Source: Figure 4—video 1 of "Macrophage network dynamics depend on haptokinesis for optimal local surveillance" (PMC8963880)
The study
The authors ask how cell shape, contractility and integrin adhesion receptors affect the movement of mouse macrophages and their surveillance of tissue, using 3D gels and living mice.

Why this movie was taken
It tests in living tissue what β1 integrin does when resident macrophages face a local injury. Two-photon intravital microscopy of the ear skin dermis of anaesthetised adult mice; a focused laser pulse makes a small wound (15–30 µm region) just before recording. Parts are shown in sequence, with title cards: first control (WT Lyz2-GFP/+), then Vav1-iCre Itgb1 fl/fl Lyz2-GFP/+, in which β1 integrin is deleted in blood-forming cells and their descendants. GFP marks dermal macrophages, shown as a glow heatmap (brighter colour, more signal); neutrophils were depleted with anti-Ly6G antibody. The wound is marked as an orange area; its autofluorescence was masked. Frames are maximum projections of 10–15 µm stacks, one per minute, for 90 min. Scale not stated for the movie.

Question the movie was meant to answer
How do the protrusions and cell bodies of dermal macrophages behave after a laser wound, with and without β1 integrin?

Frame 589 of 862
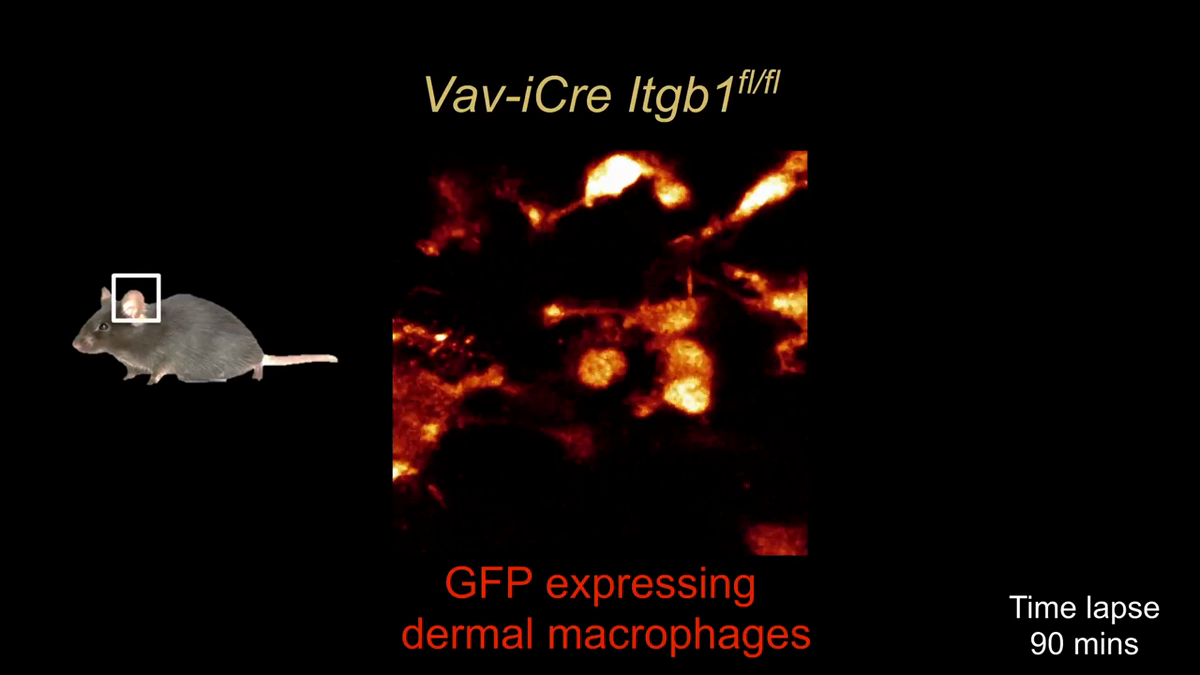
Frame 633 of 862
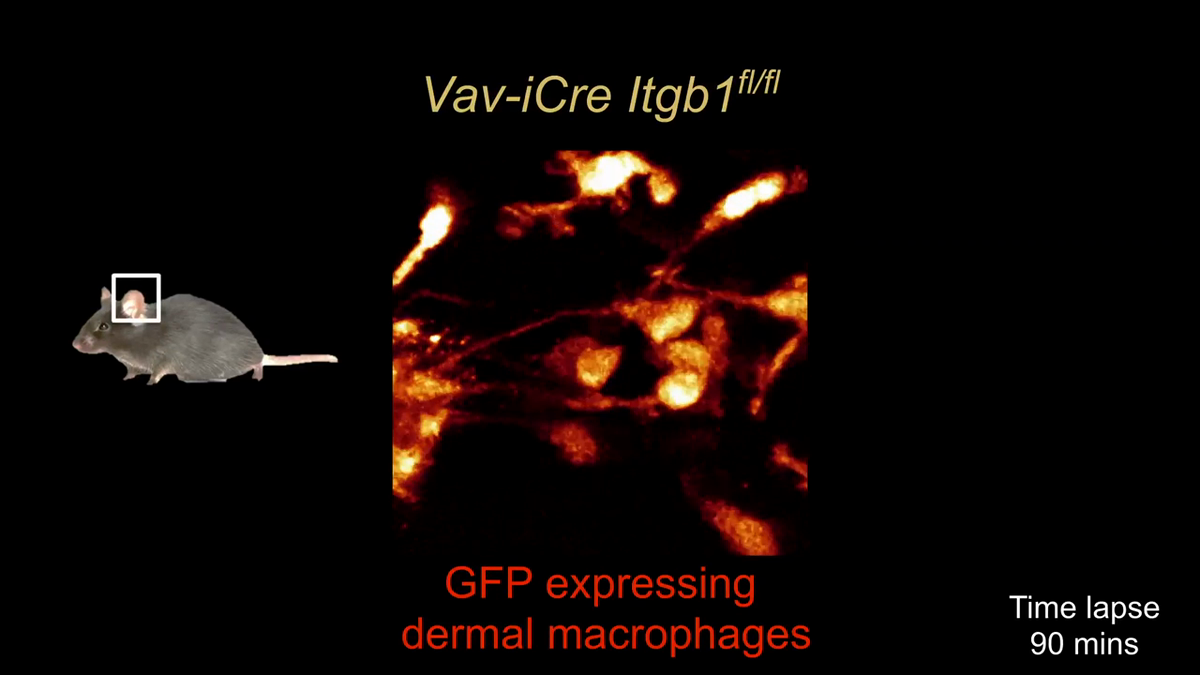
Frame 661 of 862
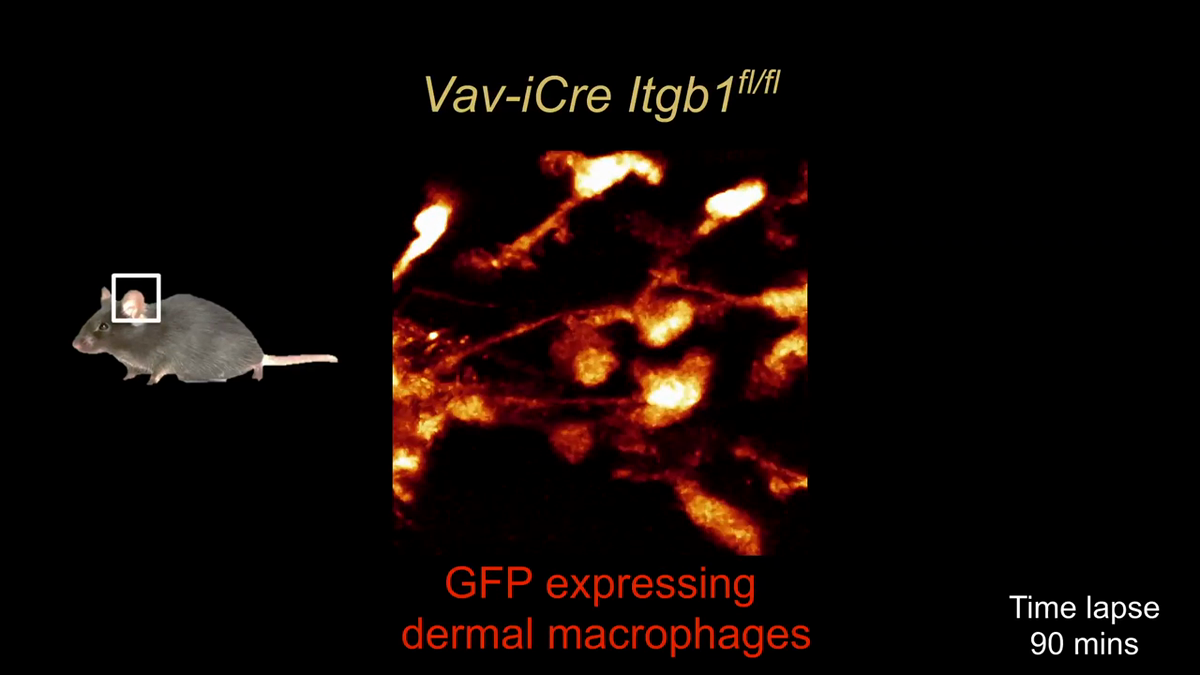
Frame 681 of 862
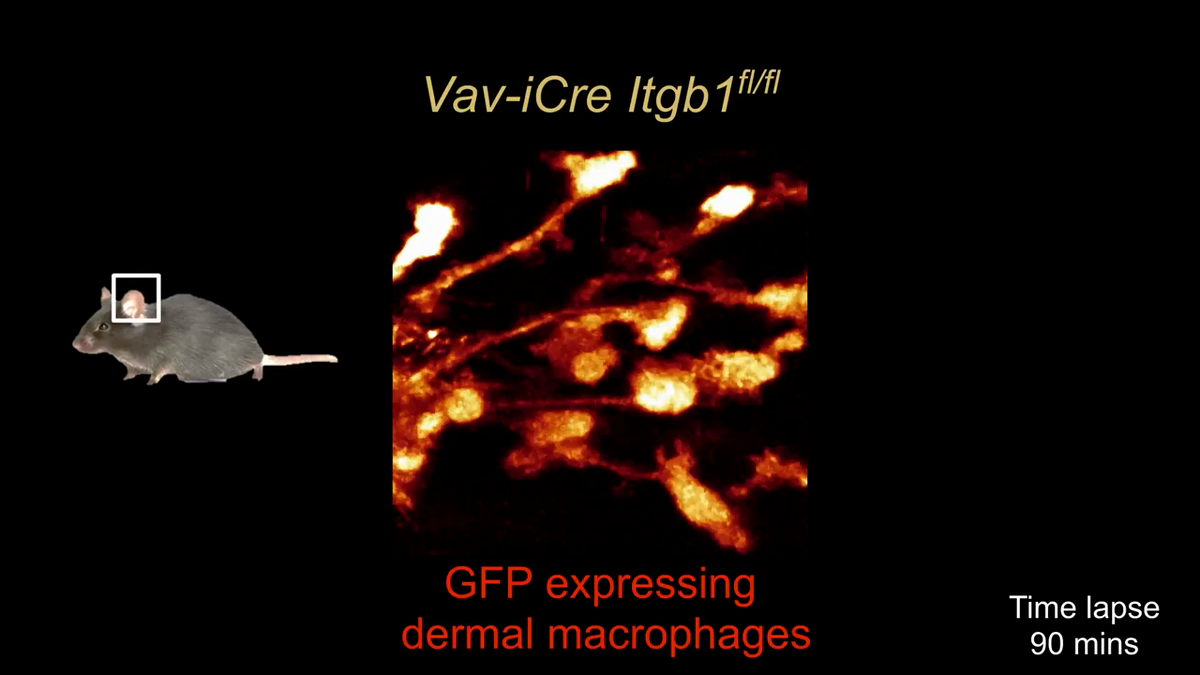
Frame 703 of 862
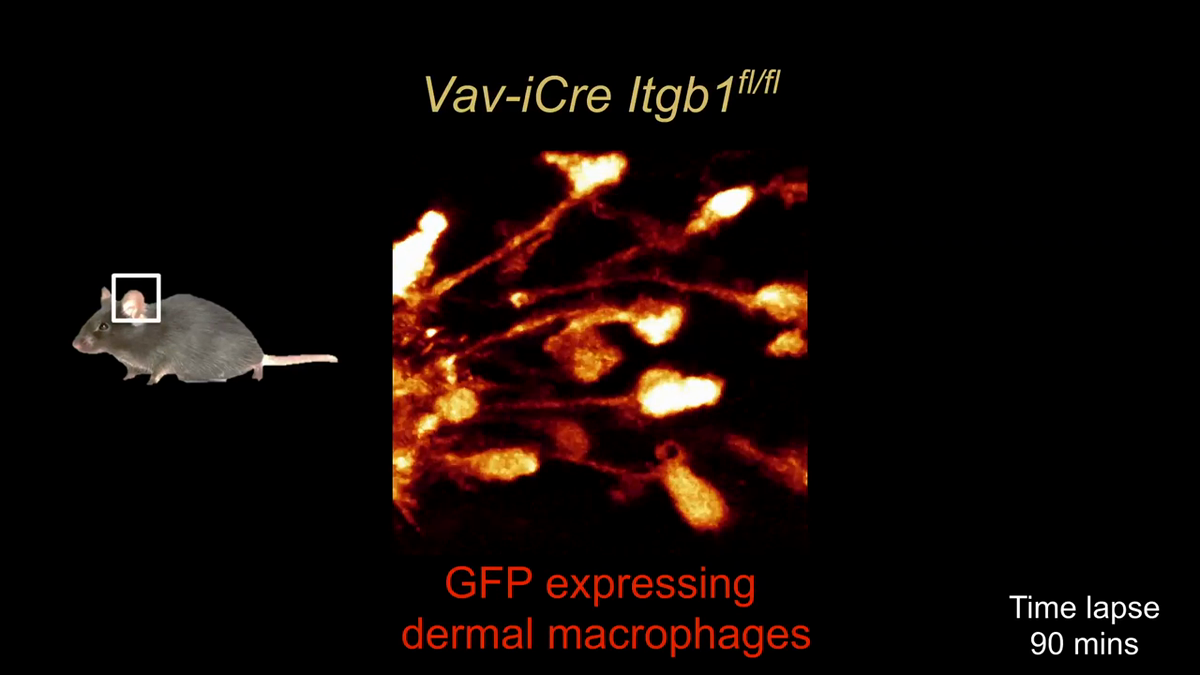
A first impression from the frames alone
The non-responding macrophage changes into a larger, dimmer sphere and may be swelling, dying or being covered. Seen: early on this cell is compact and fairly bright. A dim lobe appears on its wound side around frames 625-673, core and lobe lose their boundary by about 745, and the end state is a large, round, dim, textured disc with a bright spot at its rim, touching the body of the mid-field cell. It never polarises to the wound while its neighbours do. The notes call it only unresponsive. Inference: the GFP may be diluted by swelling or leaking from a stressed or dying cell, or the cell may be flattening against tissue. The mid-field cell's body comes to rest against it, so the contact could be inspection or early engulfment. A second dim cell underneath would look similar.

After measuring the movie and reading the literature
Growing dim macrophage may be two overlapping cells
Near a skin wound one compact macrophage seems to become a larger, dimmer disc, but the flattened picture cannot show whether a dim second cell lies beside it or the cell itself flattened, and nothing measured points clearly to death.

What cannot be tested comes first: the movie is one maximum projection of 10-15 µm, with no depth, second colour or death dye. Whether this is one cell or two is therefore not shown, and the case rests on 1 cell in 1 section.

In mouse skin lacking β1 integrin in blood-derived cells, many macrophages near a laser wound stretch or slide toward it. The reader picked one rounded cell that seems to turn into a larger, dimmer sphere, and asked whether it swells, dies or is covered.

The change in appearance is seen. The section holds 90 one-minute time points and ends at frame 803; later frames are frozen. A compact, fairly bright cell gains a dim haze at about 14-18 min and a distinct wound-side lobe by 20-26 min, earlier than stated. The lobe stops spreading at about 36 min. From about 50-60 min the core fades and its border blurs, leaving a dim disc against a bright neighbour.

Dilution by swelling fits poorly. While the lobe forms, core brightness (138-146) and area barely change. The outer lobe does not brighten as the core fades. No fragments or engulfing cup are seen. Against my reading, the inner lobe rises from 61 to 96 as the core fades, then drops to 70, and summed signal falls 18% from its peak while staying 10% above its early value. Either could fit spreading or slow leakage.

One comparison in the same field is useful. At 46-56 min a bright cell crosses a dim round cell, looks like a core in a lobe, and leaves; the dim site reads 74 before and 59-83 after. That is 1 of 1 event, and it separates within 10 min, which the target never does in over 65 min.

The late fade has no settled cause. Two unsaturated neighbours keep their brightness after 64 min, but the top cell dims, another falls at the end, and signal in the right third falls after 48 min. A local focus shift remains possible.

I favour overlap (about 50%), then one cell flattening (about 33%); death or swelling is about 9%. Fig. 4C prints the disc at 90 min with a very short track, and supplements 1 and 2 do not show the change. The passages I read do not discuss it. The nearest other paper opened concerns dying epithelium in fly embryos. No new biology is established; the raw z-stack would decide.

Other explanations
1. One living cell flattening or spreading a thin sheet around a thick core: about 33%. For: lobe grows from the core's edge, stays attached, inner lobe rises as core falls, one final outline; a thin sheet looks dim. Against: core brightness and area unchanged while the sheet forms; sharp border; outer lobe flat. A maximum projection weakens each of these. Needs z-stack; not run.
2. Swelling, dilution or leakage in a stressed/dying cell: about 9%. For: larger, rounder, dimmer end; core falls about 20% after 48 min; summed glow falls 18% from its peak (225 to 184), as slow leakage might give. Against: core stays at 138-146 while the lobe appears; summed glow is still 10% above its 8-16 min value; no abrupt loss or fragments. Free GFP should even out within seconds in a thick connected bleb (established knowledge). Needs death dye; not run.
3. Local focus shift/field fading as the cause of the late core fade (alone, with no second cell): about 5%; as a contributor, open. For: signal in the right third falls from 40.6 (48 min) to about 32, and the cell at the top dims from saturation to 223; lobe and lower dim cell rise together at 0-44 min (r=0.68, weak since both trend upward). Against: lower-left (193, 201, 189) and lower-right (173, 179, 227) bodies do not dim between 64 and 87 min; the right-hand one rises to 238 and then falls to 184; two bright ones are mostly saturated and uninformative. It cannot easily explain a fixed new outline.
4. Engulfment by the bright neighbour: about 3%. For: its process repeatedly runs along the rim, body ends in contact. Against: no closing cup or transfer seen.

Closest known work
PMC8963880 (source, opened): prints the end state in Fig. 4C, without comment or a size/brightness plot. Nearest other paper opened: PMC11392819, laser/UV wounds in Drosophila embryos with swelling, annexin V/SYTOX-positive necrosis and frustrated macrophage engulfment; same theme of wound and swelling, but epithelial dying cells and death dyes, not skin macrophages. Not opened, abstracts only: PMC8293990 (astrocyte pyroptotic swelling), PMC9939765 (corneal microinjury and resident macrophages). Uderhardt 2019 seen only as a citation. What is left as new: only the time course of one cell's appearance; no new biology is established.

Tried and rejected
First automatic core tracker wandered onto the lobe (unused); replaced by hand-guided seeds. Phase correlation on wound specks failed because that area starts empty and changes, so drift was not measured independently. A speck near x=548, y=337 was tried as a focus marker but was covered by processes. Late size of the lower dim cell rejected (mask leaks at 72-76 min); before that it also grew (322 to about 1400 px, 20-60 min), so a dim object enlarging is not unique to the target. An earlier claim that field signal simply rises was narrowed: it rises to about 48 min, then partly falls. Other movies not comparable. Searches without a match: checks.

